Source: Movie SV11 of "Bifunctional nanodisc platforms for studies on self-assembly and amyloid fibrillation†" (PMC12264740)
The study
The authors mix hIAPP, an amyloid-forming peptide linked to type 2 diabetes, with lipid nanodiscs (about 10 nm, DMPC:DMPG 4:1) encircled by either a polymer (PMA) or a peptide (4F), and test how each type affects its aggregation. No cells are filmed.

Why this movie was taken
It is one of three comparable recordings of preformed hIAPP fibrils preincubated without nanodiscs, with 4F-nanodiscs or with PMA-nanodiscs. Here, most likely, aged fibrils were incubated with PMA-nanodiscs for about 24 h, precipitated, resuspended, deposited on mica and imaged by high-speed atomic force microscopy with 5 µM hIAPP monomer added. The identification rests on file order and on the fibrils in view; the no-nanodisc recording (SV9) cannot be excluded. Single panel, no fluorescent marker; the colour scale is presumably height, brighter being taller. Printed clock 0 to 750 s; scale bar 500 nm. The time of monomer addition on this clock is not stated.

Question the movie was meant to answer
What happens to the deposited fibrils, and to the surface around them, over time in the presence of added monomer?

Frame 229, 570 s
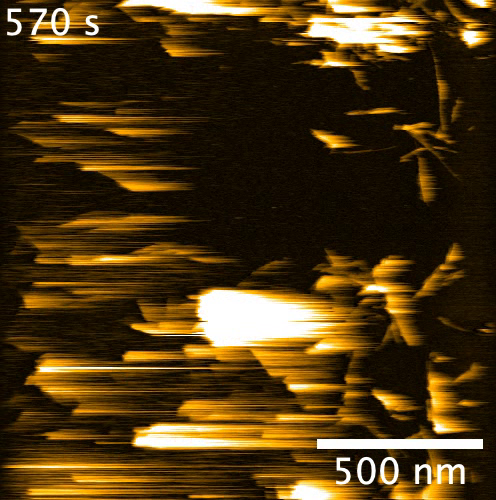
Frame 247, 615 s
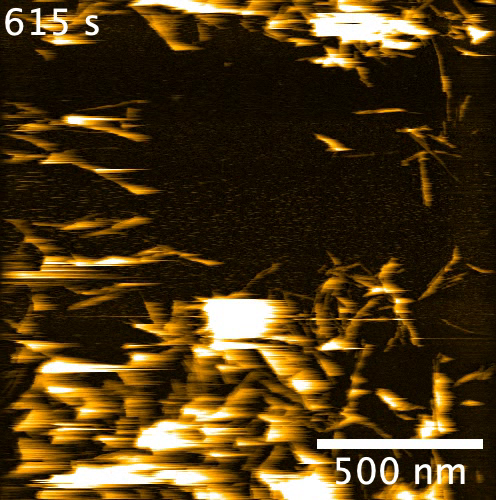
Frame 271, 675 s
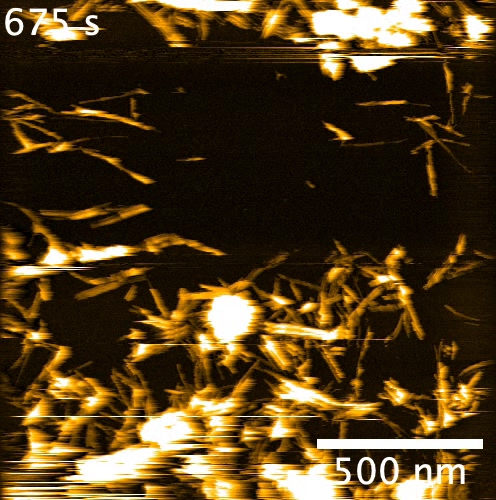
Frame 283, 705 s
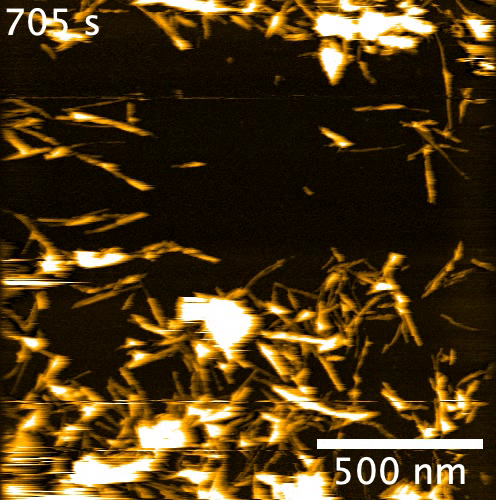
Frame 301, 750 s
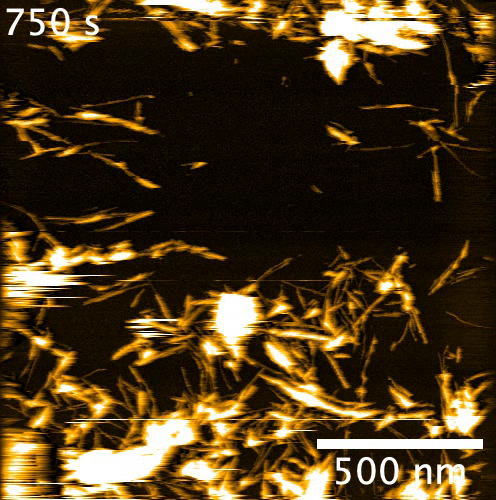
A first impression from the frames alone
An end quiet for over nine minutes starts growing, with an extension thinner than its parent. Seen: from about 555 s a dim, slim extension appears and persists through sharp scans, ending about 75 nm beyond the old rod end. It is slimmer and dimmer than the rod it continues. Inference: a dormant end became competent, and perhaps only one protofilament of a bundled seed is templating. A different polymorph or a thin fibril emerging from beneath the rod is also possible. The extension lies along the scan axis, so its exact length is less certain than its existence.

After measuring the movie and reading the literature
A quiet amyloid rod sprouts a thin tail
One end of one amylin amyloid rod showed no growth for about eight minutes after fresh peptide was probably added, then grew a lower, thinner tail some 80 nanometres long; pauses are already known, and neighbouring rods in the same movie grew at once, one with a thin tail and one with a tail of full height.

Not tested, and said first: heights are colours without a nanometre scale, and the two companion fibril movies were not seen. The five movies opened show nanodiscs without seeds. Everything below concerns one end of one rod, compared with three other ends in the same field.

Amyloid fibrils lengthen when monomers add to their ends, and ends can pause. Did one rod really wait and then grow something thinner than itself?

The observation holds. In 51 scans taken 15 s apart and registered on neighbours, the space beyond the rod's right end is empty in usable scans up to 540 s, although equally faint filaments are visible elsewhere. A tail appears at 555-570 s and persists. Its tip moves from at most 413 px to 435 px, with a few small backward readings, gaining about 75-80 nm. It bends across several scan lines. In sharp late scans its middle measures 40-50 red units, against 210-240 and 111-136 for the two halves of its parent.

Comparison narrows the claim. The diagonal rod grew a thin tail early, by about 135 s. The vertical fibril also grew early, but with an extension as tall as its stub. The upright rod had only a marginal thin nub, which later thickened. So thin extension is shared by some ends, not all, and late onset was seen in 1 of 4. The quiet rod's left end may also have crept about 14 nm, so only the right end can be called quiet.

The best reading is elongation by one thin component of a composite seed after a long pause. That the seed is composite, that one protofilament templates, and what ended the pause are inferences. A thin fibril emerging from beneath or beside the rod remains possible. Onset follows noisy scans at 510-525 s, so a mechanical trigger is possible too.

The movie's identity needs correcting. Fig. 2f, without nanodiscs, shows this field at 720 s, and Fig. S4 shows the same landmarks under Buffer. It is control SV9, so it says nothing about PMA-nanodiscs. If its legend places monomer addition at 60 s, the wait was about 8 min.

The paper reports elongation but not this delay or height step. Pausing, stepwise and unequal growth of amylin ends are known; stop-and-go growth is described for hydrophobin and prion fibrils. What is left is a single late case with a height step: a real but modest new instance of known behaviour.

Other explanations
1. A thin fibril growing from beneath or beside the rod (secondary nucleation or a hidden thin fibril): about 23%. For: two-level parent, angle between tail and rod, new objects on bare mica from about 615 s. Against: nothing seen beside the rod before 555 s, and the tail leaves from the end. Not separable here.
2. A preformed filament landing whole: about 5%. Against: tip trend from 417 to 435 px over 195 s. A short piece landing and then growing is not excluded.
3. A change of polymorph at the end: about 5%. Fold is untested.
4. Imaging artefact (parachuting, double tip, drift): about 7%. Against: crosses several rows, persists in sharp scans at 675-750 s, registered to neighbours. For: duplicated or doubled scans at 450-510 and 630-660 s.
5. The disturbance at 510-525 s, or the scanning tip, unblocked the end. Can be true together with the main reading; one coincidence in time, untested.

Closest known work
NEAREST: PMC7352471 (opened), HS-AFM review of Abeta and amylin sharing authors with this paper. Same: ends alternate between pause and growth, full-length amylin grows stepwise and unequally at its two ends, growth mode can switch along one Abeta42 fibril, amylin thickness ranges from 9 to 20 nm. Left as new: one amylin seed end whose extension is clearly lower than the seed, after a pause of about 8 min.
PMC12912973 (opened), hydrophobin RolA: discontinuous growth, mean pauses about 60-75 s, rodlets elongating within bundles. Differs: protein, shorter mean pauses.
PMC10100569 (opened), prion protein: stop-and-go growth, occasional change of fibril type. Differs: fluorescence, no height.
PMC2951901 and PMC9720346: not opened, only openings seen.

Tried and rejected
Two registration scripts failed on an axis error, corrected in a check. The first automatic tail length broke at the dim gap in late scans; replaced by path tracking. The diagonal's automatic reach saturates at its limit; its binned signal was used instead. The null line for the diagonal in a check crossed other fibrils and is not a valid null; the images carry that point. The bare-mica pixel count is inflated by streaks and drift and was not used for rates. The earlier idea that thin tails are the rule was dropped because the vertical fibril is a counter-example. Equal-height growth is therefore detectable with the same measure.

